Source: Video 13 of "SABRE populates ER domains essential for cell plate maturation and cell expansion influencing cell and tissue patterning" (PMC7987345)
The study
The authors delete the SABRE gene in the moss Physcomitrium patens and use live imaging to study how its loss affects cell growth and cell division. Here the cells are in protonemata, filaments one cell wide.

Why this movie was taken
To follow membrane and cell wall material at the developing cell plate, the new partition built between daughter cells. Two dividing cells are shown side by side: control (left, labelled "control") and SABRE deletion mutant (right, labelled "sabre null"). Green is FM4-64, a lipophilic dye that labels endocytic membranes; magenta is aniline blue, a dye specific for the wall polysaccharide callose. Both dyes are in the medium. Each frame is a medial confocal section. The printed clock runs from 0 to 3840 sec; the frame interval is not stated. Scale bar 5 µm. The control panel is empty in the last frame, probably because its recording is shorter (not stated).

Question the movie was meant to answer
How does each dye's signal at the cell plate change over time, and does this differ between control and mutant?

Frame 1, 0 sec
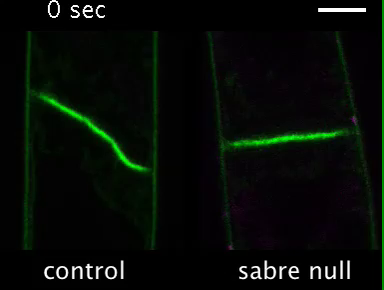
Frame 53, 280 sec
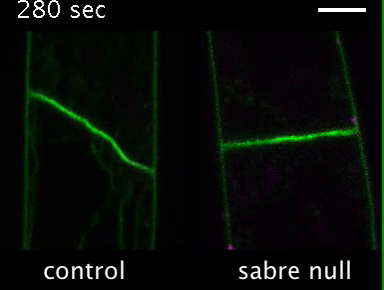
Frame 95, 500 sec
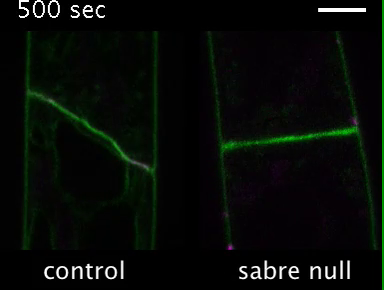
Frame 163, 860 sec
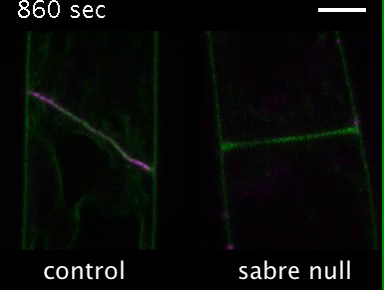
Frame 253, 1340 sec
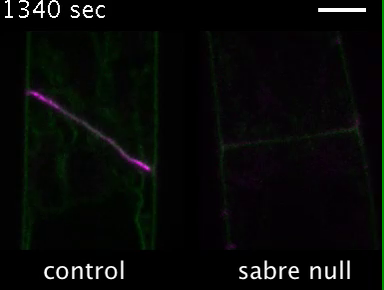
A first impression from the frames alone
Spatial order of FM4-64 loss looks reversed: ends first in the control, centre first in the mutant. Seen: in the control, the first-attached end segment is already weak in FM4-64 by about 280-320 sec while the middle stays bright, and that segment gains callose. In the mutant, the middle thins first and the two ends stay thicker and richer in membrane dye until about 980 sec, just where callose is missing. Inference: after attachment the control ends switch quickly from membrane network to wall, whereas the mutant ends hold unprocessed membrane. SABRE may act on this local conversion at the margins, which would link the callose delay to a membrane step rather than to callose synthase alone.

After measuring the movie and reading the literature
Mutant wall edges gain membrane dye late
In the one mutant moss cell shown, both edges of the new dividing wall filled with membrane dye about seven minutes after the middle had begun to fade; this late start alone accounts for one edge staying bright, while the other edge also faded more slowly for a time.

The evidence is one plate per genotype. No other movie carries FM4-64, no cell carries both this dye and microtubules, and total dye cannot separate delivery from removal. The mechanism is therefore untested.

A moss cell divides by building a plate outwards until it meets the side walls. The first reader saw dye leave the control plate from its ends but the mutant plate from its centre, and inferred that SABRE converts membrane to wall at the margins.

In the mutant, 2 of 2 ends do hold 1.5-1.9 times the dye of the middle from 880 to 1200 s. The excess reaches 1.5-2 µm from the wall and survives checks for saturation, fading and membrane overlap. In the control, only 1 of 2 ends fades first; the other fills late and is briefly richer than the middle, 1.33 at 660 s. The reversal therefore rests on one end of one oblique plate.

The profiles show that mutant ends begin with a third of the middle's dye and keep gaining until 400-440 s, while the middle is already falling. Late filling is thus seen. Whether it is sufficient differs by end. At the right end it is: from 520 to 1000 s it decays with a constant of 402 s, against 383 s in the middle. At the left end it is not clearly so: 680 s over the same window, with a bootstrap interval excluding equality. That end has a long plateau and then falls at an ordinary pace. Continued delivery or delayed clearance would both look like this, so the first reader's local-clearance idea survives there, weakened.

A persistent phragmoplast could supply late membrane. Video 4 and Fig. 3A show one still strong at the end of the clip in a mutant cell, and the paper counts this in 10 of 10 mutants. The connection to dye is inferred.

The link to callose is not supported locally. In both plates callose starts at the ends and spreads inward (Spearman with distance 0.88 and 0.99), as in the Video 14 control. In the mutant these are the ends that lost dye last. Callose is late over the whole plate. Outside access of the stain and edge-biased deposition remain equally possible.

The paper averages the dye along six plates per genotype and does not report order. Centre-edge maturation differences, and poor synchrony when a phragmoplast persists, are known in Arabidopsis. What is new is a small spatial observation in one cell. Profiles of the twelve Fig. 8B cells, aligned to contact at each end, would decide whether it belongs to the genotype.

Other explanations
1. Slower local clearance at the margins in the mutant (first reader). For: left end, 1 of 2, slower at 520-1000 s. Against: right end not slower; both fall normally after their plateau; callose still begins at these ends, so lingering dye does not block it locally; callose is late over the whole plate. About 20% as main cause in this plate; as a SABRE effect, lower, since n = 1.

2. Cell or geometry difference instead of genotype (oblique, bent control plate; nearly transverse mutant plate). For: one cell each; the two control ends differ twofold in half-loss; the control left end also fills late (peak 240 s). Against: both mutant ends agree. About 40% as the reason the two panels differ; it is compatible with late filling.

3. Different starting stage. For: both plates are incompletely attached at 0 s, and the mutant right end appears to close about 100 s later. Against: such a shift is shorter than the 280-400 s end-to-middle delay. Partial contributor, about 15%.

4. Optical or display artefact (parental membrane, tilt, saturation, fading, colour blending). For: left junction slightly broad; white control pixels mix dyes. Against: distance, peak, integral and normalisation tests. About 5% for the mutant. Tilt cannot be excluded outright from one focal plane.

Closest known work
Nearest: PMC7987345 (source, opened): same cells and dyes, late callose, persistent phragmoplast. Left as new: the profile along the plate in one cell per genotype, i.e. late-filling mutant ends and callose starting at the ends regardless of dye order.

PMC10355833 (passages opened): Arabidopsis; outer leading zone drives expansion while the inner lagging zone loses microtubules, and membrane identity changes after one-sided attachment. Same: centre-edge difference. Differs: PI(4,5)P2 and SAC9; no FM4-64 loss order in passages read.

PMC7866812 (passages opened): Arabidopsis katanin mutant; persistent phragmoplast, low callose, growth and maturation out of step, vesicles added at the rim. Differs: fixed root cells, KNOLLE lost early rather than membrane dye kept.

PMC2490694, PMC10360171, PMC4171706, PMC8825336: search abstracts only, not opened; outward growth and plate maturation. Six searches found no paper on the spatial order of FM4-64 loss in sabre mutants.

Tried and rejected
My earlier statement that mutant ends clear no slower than the middle was withdrawn for the left end: it compared decay over different phases; the same-window test shows slower decay there. First trace missed the plate; discarded. Control half-loss within 1 µm of the wall rejected (low peak, side membrane). Mutant callose onset of 760 s at the outermost right pixels rejected: a magenta spot already sits on that wall. Video 14 mutant not a replicate (failed division). Video 4 profiles are projections with chloroplasts masked: qualitative only. Bootstrap intervals resample time bins within one cell; they say nothing about other cells.

